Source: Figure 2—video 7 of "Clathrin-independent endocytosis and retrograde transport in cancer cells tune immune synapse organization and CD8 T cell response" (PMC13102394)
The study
The authors work on endophilin A3 (EndoA3), a membrane-curvature protein used in a form of endocytosis that does not need clathrin. They ask which adhesion proteins of cancer cells it handles, where these go afterwards, and whether this matters for contacts with CD8 T cells.

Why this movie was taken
ICAM1 is an adhesion protein of the immunoglobulin-like family, to which known EndoA3 cargoes belong. The cells are LB33-MEL human melanoma cells, which lack detectable EndoA3 of their own and were made to express EndoA3-GFP stably (green); they were also transiently transfected with ICAM1-mScarlet (red). No T cells are added. Live TIRF microscopy shows only fluorescence at or very near the membrane facing the glass. Left: full view; right: enlargement of the white box. A white arrowhead marks a punctate ICAM1 structure to follow. One frame per second for 2 min; printed clock in min:s. Scale bar 10 µm (left panel).

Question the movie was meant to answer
How do the ICAM1 and EndoA3 signals behave over time at the cell surface, and are they related in place and timing?

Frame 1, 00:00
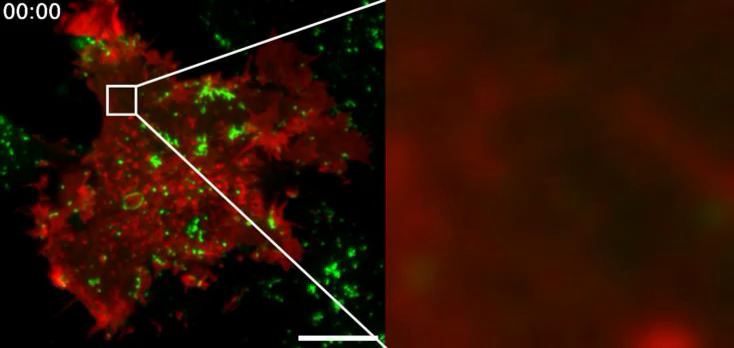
The melanoma cell is spread flat on the glass, and its lower membrane carries ICAM1, a transmembrane adhesion protein that T cells bind through LFA-1. EndoA3 is a cytosolic BAR-domain protein. From other work, endophilins bind and bend membrane and help to form and cut off tubular carriers; with EndoA3, this takes in immunoglobulin-like cargoes such as ALCAM without clathrin. If ICAM1 is such a cargo, EndoA3 should gather at ICAM1 spots, and both should then leave the thin layer TIRF can see. Loss of signal alone would not prove uptake, since a structure could also disperse or slide sideways.

At the start, ICAM1-mScarlet coats the whole adherent surface, with many small puncta beneath the cell body and stronger signal at the ruffled, spiky margins, where membrane probably folds or piles up. EndoA3-GFP instead sits in discrete puncta, irregular clusters and one ring, so it is concentrated at particular membrane sites. Neighbouring cells show EndoA3 without ICAM1, as expected from stable versus transient expression, so EndoA3 patches do not need the tagged ICAM1.

The enlarged patch, roughly 4 µm wide near the cell edge, is quiet: ICAM1 is dim and diffuse apart from a bright spot at its border, EndoA3 is barely above background, and no structure is marked yet.

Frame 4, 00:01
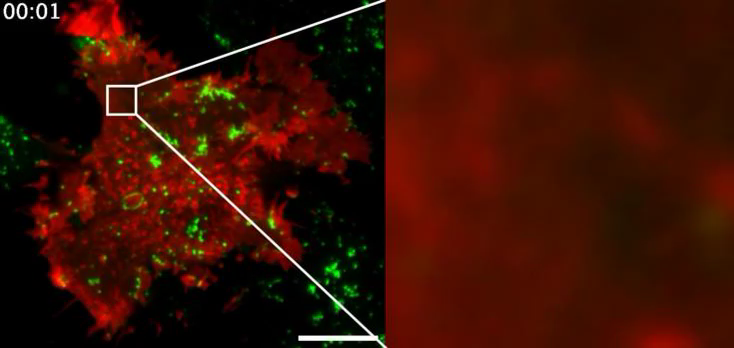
The melanoma cell has not started a recognisable uptake event in the enlarged patch. ICAM1 there is brighter but still diffuse, and ICAM1 over the rest of the cell's lower surface rises too, by about 14%. EndoA3 in the same cell does not change in brightness or sharpness, so a focus change is unlikely. A rise shared across the cell within one second is also too broad and fast for ICAM1 delivery to this site; a change in how strongly the ICAM1 tag fluoresces or is excited is more likely.

The EndoA3 clusters and the ring under the cell body keep their places and shapes, so these assemblies last longer than a second. Within the patch, EndoA3 remains very weak. At the border facing the cell interior, a faint EndoA3 spot now has a little more ICAM1 beside it, while the ICAM1 streak leading there looks more broken up. This could be ICAM1 shifting within the membrane, but one frame of dim signal cannot separate that from noise, and being neighbours does not show recruitment. The interval mainly gives a baseline for judging later structures.

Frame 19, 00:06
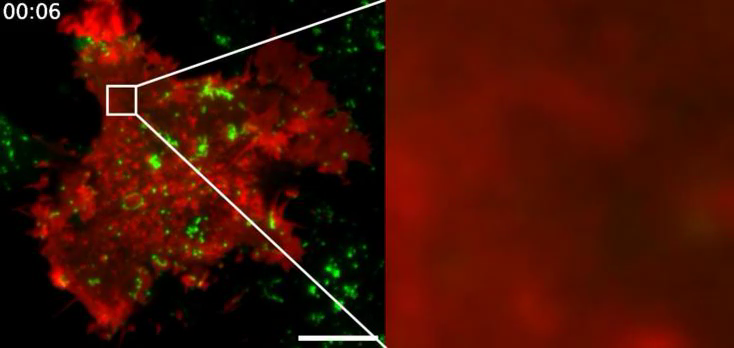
ICAM1 briefly concentrates at a small spot in the marked patch, on the side toward the main cell body. It is faint at 00:03, brightest at 00:05 and weaker again at 00:06, with no detectable EndoA3 on it. A vesicle carrying ICAM1 may have come close to the membrane, or surface ICAM1 may have clustered or been pressed toward the glass in a small fold. The fading cannot yet be read as uptake, because ICAM1 puncta across the whole cell look softer at 00:06, suggesting a slight focus change.

The faint EndoA3 spot at the patch's interior border persists but fluctuates, with ICAM1 beside it rather than clearly on top, so it still shows no recruitment. The ICAM1 streak is continuous again, so its earlier break-up was probably noise. Elsewhere, the large EndoA3 clusters and the ring hold their positions, consistent with stable assemblies rather than carriers that leave within seconds.

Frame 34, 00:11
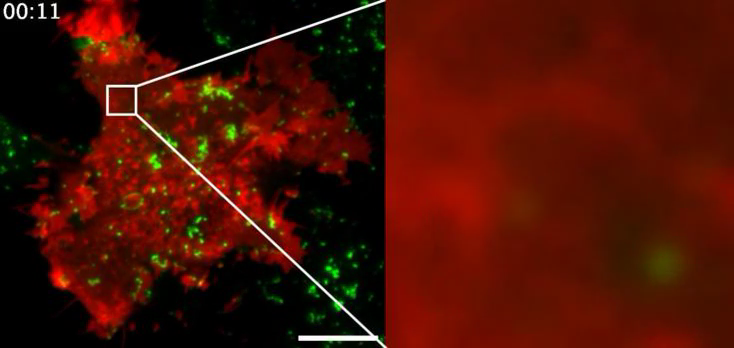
EndoA3 now assembles at two sites in the enlarged patch, but neither is clearly loaded with ICAM1. Near the border facing the cell interior, an EndoA3 punctum is faint at 00:07, sharp by 00:08, and still present, slightly dimmer, at 00:11. Fresh recruitment from the cytosol onto curved membrane would give such a quick rise. However, the earlier border spot fades as this one appears less than 1 µm away, so a moving EndoA3-coated structure is also possible. The punctum lies where ICAM1 is low, so it may be handling another cargo, or ICAM1 too sparse to stand out.

A second, much weaker EndoA3 spot persists from 00:08 near the middle of the patch. ICAM1 concentrates beside it, as a short streak at 00:10 and then as a broader patch at 00:11. EndoA3 was there first, but the ICAM1 signal is still shifting and only adjacent, so this is a candidate meeting rather than demonstrated capture. Neither EndoA3 spot has left the surface.

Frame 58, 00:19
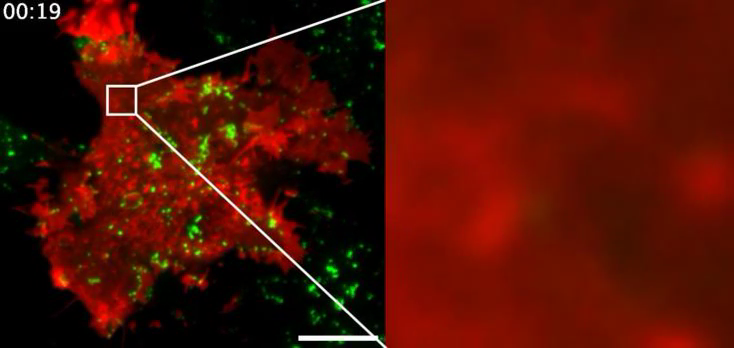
The EndoA3 punctum near the interior border has left the TIRF layer or come apart. It is still clear at 00:13, barely visible at 00:15 and absent by 00:16, giving it a lifetime of about 8 s. The large EndoA3 clusters elsewhere persist, so the loss is local and not a focus change. A carrier pulling inward or the coat falling off would both look like this. ICAM1 never concentrated on the punctum, so this is not evidence of ICAM1 uptake.

At the mid-patch site, ICAM1 gathers into a short, dense structure that shifts and changes shape but persists from 00:12 to 00:19. The weak EndoA3 spot beside it stays about half a micrometre away; it dims by 00:17 but is still detectable at 00:19, when ICAM1 touches its edge without clear overlap. ICAM1 also condenses into a compact spot at the patch edge toward the cell body, with no clear EndoA3 on it at 00:19.

These clusters stand out above a general change: diffuse ICAM1 signal has risen by about a third across the whole lower surface since 00:00, while EndoA3 in the same cell has hardly changed. The movie does not show why, but overall brightening cannot count as recruitment. EndoA3 capture of ICAM1 remains unproven.

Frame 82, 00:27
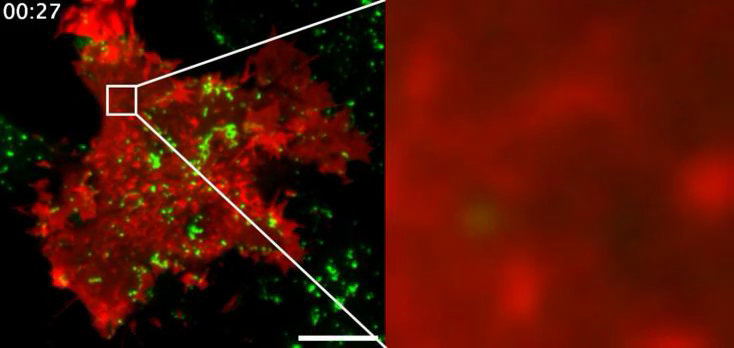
EndoA3 now briefly meets ICAM1 in the patch, but the ICAM1 enrichment does not last. At 00:20 a new EndoA3 punctum appears within one second on or very near the dense ICAM1 structure seen at 00:19, and both proteins are raised there. It is separate from the older weak EndoA3 spot beside it, which is gone by 00:23. Rapid recruitment from the cytosol, or an EndoA3-coated carrier reaching the membrane, would both fit.

By 00:21 ICAM1 at the punctum is back near background, and a compact ICAM1 spot lies just under 1 µm away. The cluster may have slid off, or the original dispersed while another formed. That spot wanders, coming closest at 00:23, while EndoA3 dims but stays in place through 00:27. Order of arrival (ICAM1, then EndoA3) fits recruitment, but joint departure is missing, so this is contact without demonstrated uptake.

Under the cell body, a curved EndoA3 segment joins two large clusters by 00:24, so these assemblies are long-lived but can remodel.

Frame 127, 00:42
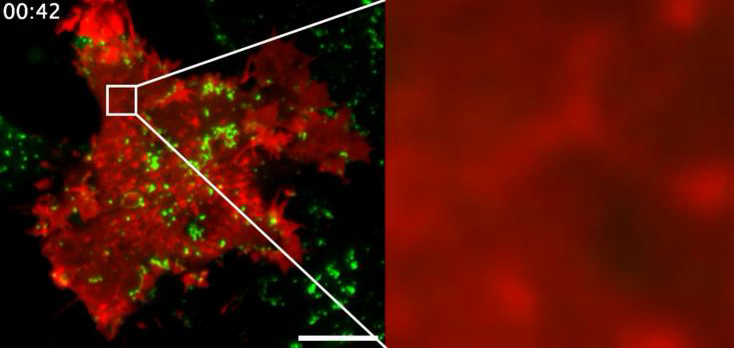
EndoA3 leaves its last site in the enlarged patch without taking the nearby compact ICAM1 spot with it. The punctum that appeared at 00:20 is almost gone by 00:29 and undetectable by 00:32, so it lasted about 8–10 s, similar to the earlier one. Its coat may have come off, or a small carrier may have moved inward. The compact ICAM1 spot just under 1 µm away stays nearly in place through 00:42, only somewhat dimmer and more diffuse, which argues against that spot being the punctum's cargo.

For the rest of the interval, ICAM1 reorganises without detectable EndoA3 puncta in the patch. Broad, faint ridges of ICAM1 shift and reconnect, probably through membrane undulation or lateral movement, and a new compact spot is present by 00:37 at the patch edge and remains at 00:42. ICAM1 clustering therefore does not require visible EndoA3. Under the cell body, the large EndoA3 assemblies persist with modest reshaping.

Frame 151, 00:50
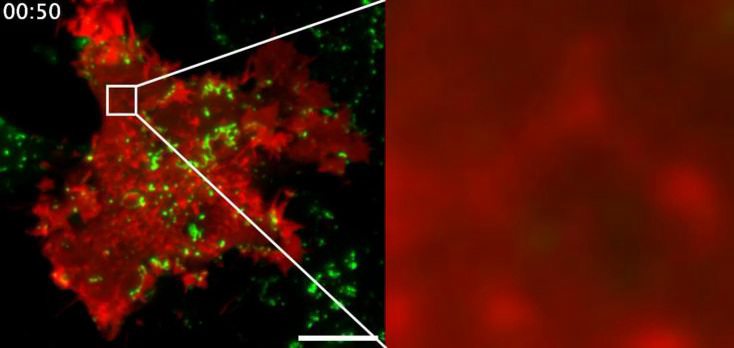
EndoA3 begins to return to the middle of the enlarged patch, but only weakly and away from the compact ICAM1 spots. A faint EndoA3 signal, hinted at by 00:44–00:46, recurs at nearly the same place through 00:50, in a zone where ICAM1 is low. This repeated position favours a few molecules binding a real membrane site, though the signal is barely above background. The nearest ICAM1 spot, a little under 1 µm away, persists without moving onto it, so there is no sign of cargo capture.

ICAM1 clusters differ in their stability. One at the patch's outer border disappears between 00:43 and 00:44 without detectable EndoA3, while the other compact spots remain, which makes a general focus change unlikely. It may have dispersed, slid out of the patch or moved inward. The ICAM1 ridge across the patch also weakens and breaks up by 00:50, probably as the membrane undulates. The large EndoA3 assemblies under the cell body persist.

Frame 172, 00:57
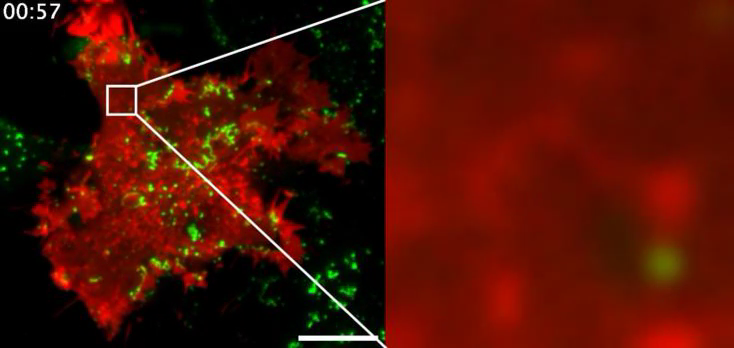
EndoA3 is building a new punctum in the enlarged patch, between two compact ICAM1 spots. It is barely detectable at 00:52, grows brighter through 00:56 and remains strong at 00:57, while staying almost in place. Growth over about 4 s at a fixed point fits progressive recruitment from the cytosol onto membrane better than a coated structure sliding in, though a slow approach toward the glass is possible. Each ICAM1 spot lies roughly 0.8 µm away and persists, and ICAM1 is not clearly enriched at the punctum, so cargo loading is still unproven. The faint mid-patch EndoA3 signal noted earlier fades by 00:51 without maturing.

Near the patch's outer border, an ICAM1 spot appears to travel about 1.5 µm between 00:50 and 00:53, then is lost as a compact spot by 00:54. If it is one structure, that speed suggests a transported vesicle or moving membrane fold, with no visible EndoA3 on it.

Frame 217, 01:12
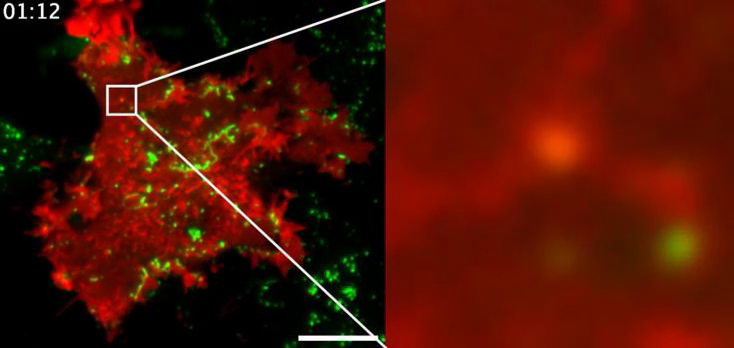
EndoA3 now meets ICAM1 at two sites in the patch, in different ways. The compact ICAM1 spot left behind when the 00:20 EndoA3 punctum faded is lost between 01:00 and 01:01, and EndoA3 appears within about 0.15 µm of it at 01:01, then fades by 01:05. ICAM1 does not visibly rise around the lost spot, so inward movement, perhaps with EndoA3 acting late to cut off a carrier, fits better than sideways spreading. Most of the ICAM1 had already gone when EndoA3 became visible, so joint departure is not shown.

On a faint ICAM1 ridge, an EndoA3 punctum appears at 01:11 without ICAM1 enrichment. At 01:12 both proteins are bright in one compact spot about 0.3 µm away, the clearest overlap in the patch so far. Bleed-through is unlikely, since the dense ICAM1 at the patch's border shows no matching EndoA3 signal. ICAM1 arriving within one second could be a carrier already bearing EndoA3 that comes close to the glass, or very fast clustering on curved membrane.

The EndoA3 punctum that formed around 00:52 has lasted about 20 s, at least twice as long as the earlier two. It dims by 01:04 and recovers by 01:07–01:09, probably through coat exchange or small movements in depth, while the ICAM1 beside it spreads and weakens.

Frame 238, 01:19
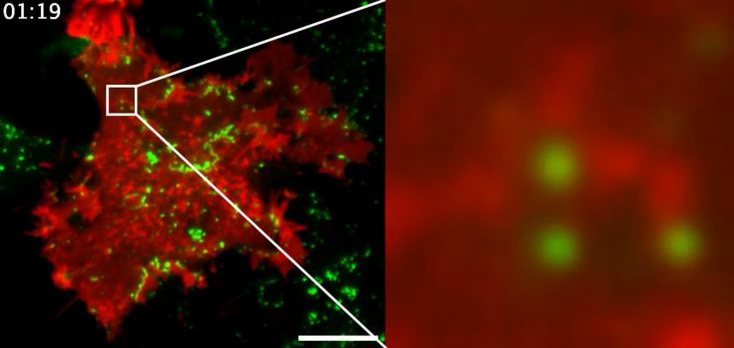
ICAM1 spreads out from its cluster while EndoA3 builds up there, so the two proteins meet but do not leave together. They share one spot and shift together by about 0.1 µm from 01:12 to 01:13, which suggests one structure. ICAM1 is densest then and nearly holds to 01:16. EndoA3 lies at one side of it at 01:14–01:15 and by 01:19 is about twice as strong as at 01:12. Most EndoA3 build-up thus follows ICAM1 arrival, although a little EndoA3 preceded it.

ICAM1 loses nearly two-thirds of its peak by 01:18 and is gone as a cluster by 01:19. As the peak falls, ICAM1 rises 0.5–0.8 µm away, partly as a spot on the adjoining ridge, and the total around the site stays roughly steady to 01:18. Much of the ICAM1 therefore spread sideways. Sudden arrival followed by spreading resembles a vesicle fusing with the surface, though a dispersing cluster or flattening fold would look similar. Some ICAM1 may still have moved inward.

A new EndoA3 punctum just under 1 µm away grows from a trace without ICAM1 enrichment, so EndoA3 build-up does not require visible ICAM1 clustering. The punctum from about 00:52 persists beside the ridge; ICAM1 rises on it briefly at 01:15, then drops while EndoA3 stays.

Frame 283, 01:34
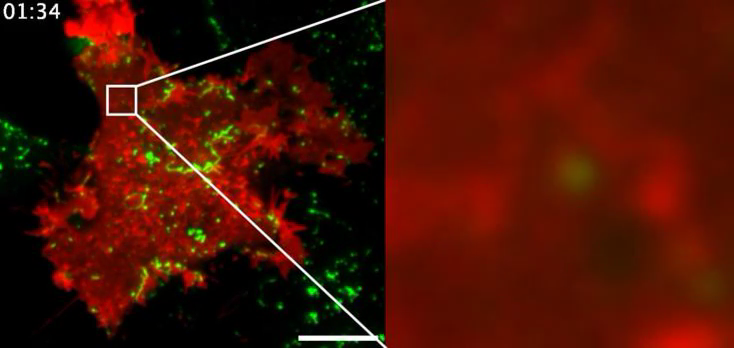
EndoA3 disassembles from, or carries membrane away at, its sites in the patch one after another, while ICAM1 stays on the neighbouring ridge. The punctum off the ridge dims by 01:21 and is nearly gone by 01:24. The one at the ridge's outer end, which formed around 00:52, holds until 01:29 and is almost lost by 01:31, a lifetime of about 40 s. The punctum that followed the ICAM1 cluster stays bright to about 01:26, drops to about two-thirds by 01:30 and to about a third by 01:34, shifted by roughly 0.2 µm. At the patch's far corner, a weak EndoA3 site flares for about 3 s, from 01:25 to 01:27, without ICAM1 enrichment. Such staggered changes, with the large EndoA3 assemblies persisting, argue against a focus change.

ICAM1 links the two ridge sites as an arc through 01:29, so EndoA3 may favour the ends of a membrane fold. As EndoA3 weakens, the arc loosens and straightens, and by 01:34 ICAM1 condenses into a compact spot about 0.9 µm from the remaining EndoA3. Membrane undulation could produce this. ICAM1 never becomes clearly enriched on the fading puncta, so coat release fits as well as carrier departure, and joint uptake remains unproven.

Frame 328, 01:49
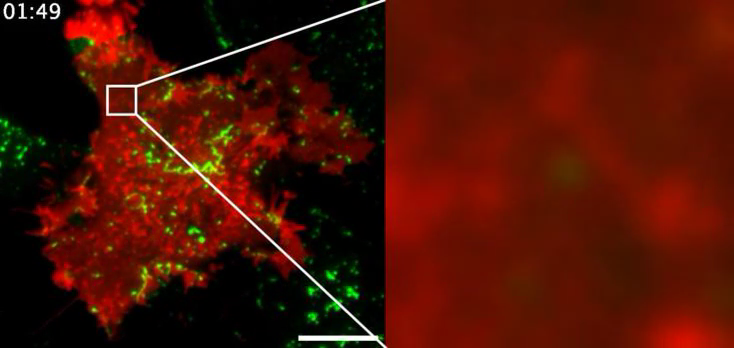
EndoA3 stays tied to the site where it followed the ICAM1 cluster, so its fading was not a completed departure. The remnant sinks close to background by 01:44, recovers at 01:46 and is weak again at 01:49, having moved only 0.1–0.2 µm. Repeated binding from the cytosol to a curved spot that outlasts any one coat would explain this, as would small movements in depth; a carrier that had left would not.

ICAM1 beside it stretches into a bent streak by 01:39, then draws back to a spot that ends about 1 µm from EndoA3. A thinner ICAM1 ridge reaches the EndoA3 site at 01:46, just as EndoA3 recovers, but a single moment of contact cannot establish recruitment.

At the far corner of the patch, where EndoA3 flared around 01:26, it builds up again from about 01:40, peaks near 01:43 and is almost gone by 01:46, with ICAM1 low throughout. EndoA3 thus returns to more than one site, and turns over without visible ICAM1 clustering. No joint loss of the two proteins is seen.

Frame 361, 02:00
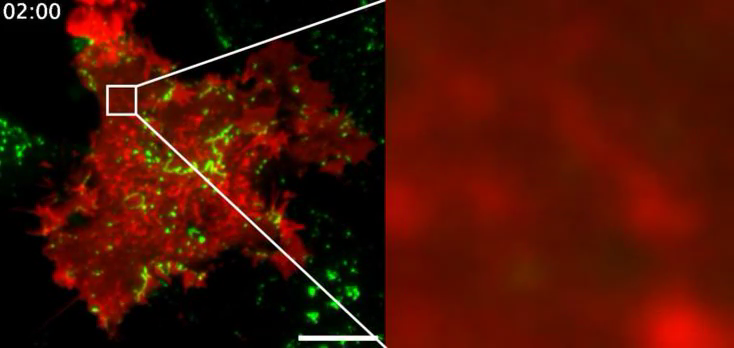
EndoA3 finally clears from the site where it had followed the ICAM1 cluster. The remnant weakens at 01:50, is barely detectable by 01:52 and does not clearly return from 01:54 to 02:00, apart from a trace at the limit of detection in the last second or two, while the large assemblies under the cell body persist. After its earlier recoveries, gradual coat loss seems likelier than a single abrupt carrier departure, but slow inward movement would look similar.

ICAM1 does not leave with it. The spot about 1 µm away spreads into an arch by 01:50, then ICAM1 forms a ridge ending at a compact spot that persists, probably as the membrane refolds. A weak EndoA3 signal, hinted at by 01:49, recurs from about 01:54 elsewhere in the patch, where ICAM1 is low.

Across the movie, the strongest overlap remains that of 01:11–01:19: EndoA3 is just detectable first, ICAM1 arrives with it, and EndoA3 then builds as ICAM1 spreads. The best candidate for uptake is 01:01, when EndoA3 appears where an ICAM1 spot has just been lost. Both support a transient link at some ICAM1 sites, but EndoA3 also assembles without ICAM1 enrichment, and uptake of ICAM1 is not directly shown.

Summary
EndoA3 is a cytosolic BAR-domain protein that binds curved membrane; in other work it helps form clathrin-independent carriers. ICAM1 spans the membrane and here covers the melanoma cell's adherent surface, with local puncta and ridges. Its diffuse signal rises by about a third over the first 20 s while EndoA3 hardly changes, a general shift of unknown cause. In the enlarged patch, EndoA3 turns over at small sites: puncta appear within about 1–5 s and last from about 3–10 s to about 40 s (the one from 00:52). ICAM1 clusters, spreads and reconnects throughout, often without visible EndoA3. The two signals meet briefly at 00:20. At 01:01 EndoA3 appears for about 4 s where a long-lived ICAM1 spot has just vanished. In the clearest overlap, faint EndoA3 appears at 01:11, ICAM1 arrives at 01:12, and EndoA3 builds to 01:19 as ICAM1 spreads sideways. By 01:19 three strong EndoA3 puncta are present, two flanking an ICAM1 arc. Two are gone by about 01:31; the one at the former ICAM1 cluster flickers until about 01:52, while ICAM1 remains nearby. Under the cell body, large EndoA3 assemblies persist but become more elongated.

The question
Partly. Both proteins form transient, local enrichments, and they are sometimes related in place and timing. From 01:12 to 01:13 they share one spot and shift together; most EndoA3 build-up follows ICAM1 arrival, which fits recruitment or retention at an ICAM1-rich site, but a little EndoA3 was there first. As this ICAM1 cluster fades, ICAM1 rises around it and the local total holds to 01:18, so spreading explains much of the loss and vesicle fusion is possible. At 01:01 ICAM1 is lost in about a second without visible spreading, with EndoA3 within about 0.15 µm; this is the best candidate for uptake, though EndoA3 is seen only once ICAM1 has mostly gone. EndoA3 also assembles where ICAM1 is low (00:11, 00:57, 01:43), and ICAM1 clusters without it (00:37–00:42), so some meetings could be chance. No clear joint disappearance was seen, and uptake is not shown. No arrowhead is visible in this file, so the intended event may differ from those followed.

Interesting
1. EndoA3 assemblies under the cell body change from compact clusters at 00:00 to elongated, branching strands by about 01:00, which persist to 02:00. They may be coated membrane tubules growing or joining. The shape change is clear, its cause less so; overexpression or illumination could contribute. Test with a membrane dye, lower expression, less light and electron microscopy.

2. EndoA3 lifetimes in the patch differ about tenfold, and one ring roughly 2.5 µm across stays recognisable throughout. In work on the related cargo ALCAM, about 90% of EndoA3 spots lasted under 30 s, but most at cargo clusters exceeded 50 s, suggesting that cargo stabilises EndoA3 (PMC7081352). Here the 40 s punctum has ICAM1 beside it but rarely on it, so another cargo could be involved. Test by measuring many lifetimes against ICAM1 and ALCAM content; photobleaching would measure exchange in the ring.

3. At 01:19, EndoA3 puncta sit at both ends of an ICAM1 arc, which loosens and straightens as they fade by 01:34. EndoA3 may favour the ends of a membrane fold, or help hold it. Confidence is low: this is one example. Test with many events against randomised positions, a neutral membrane marker, and a membrane-binding mutant of EndoA3.

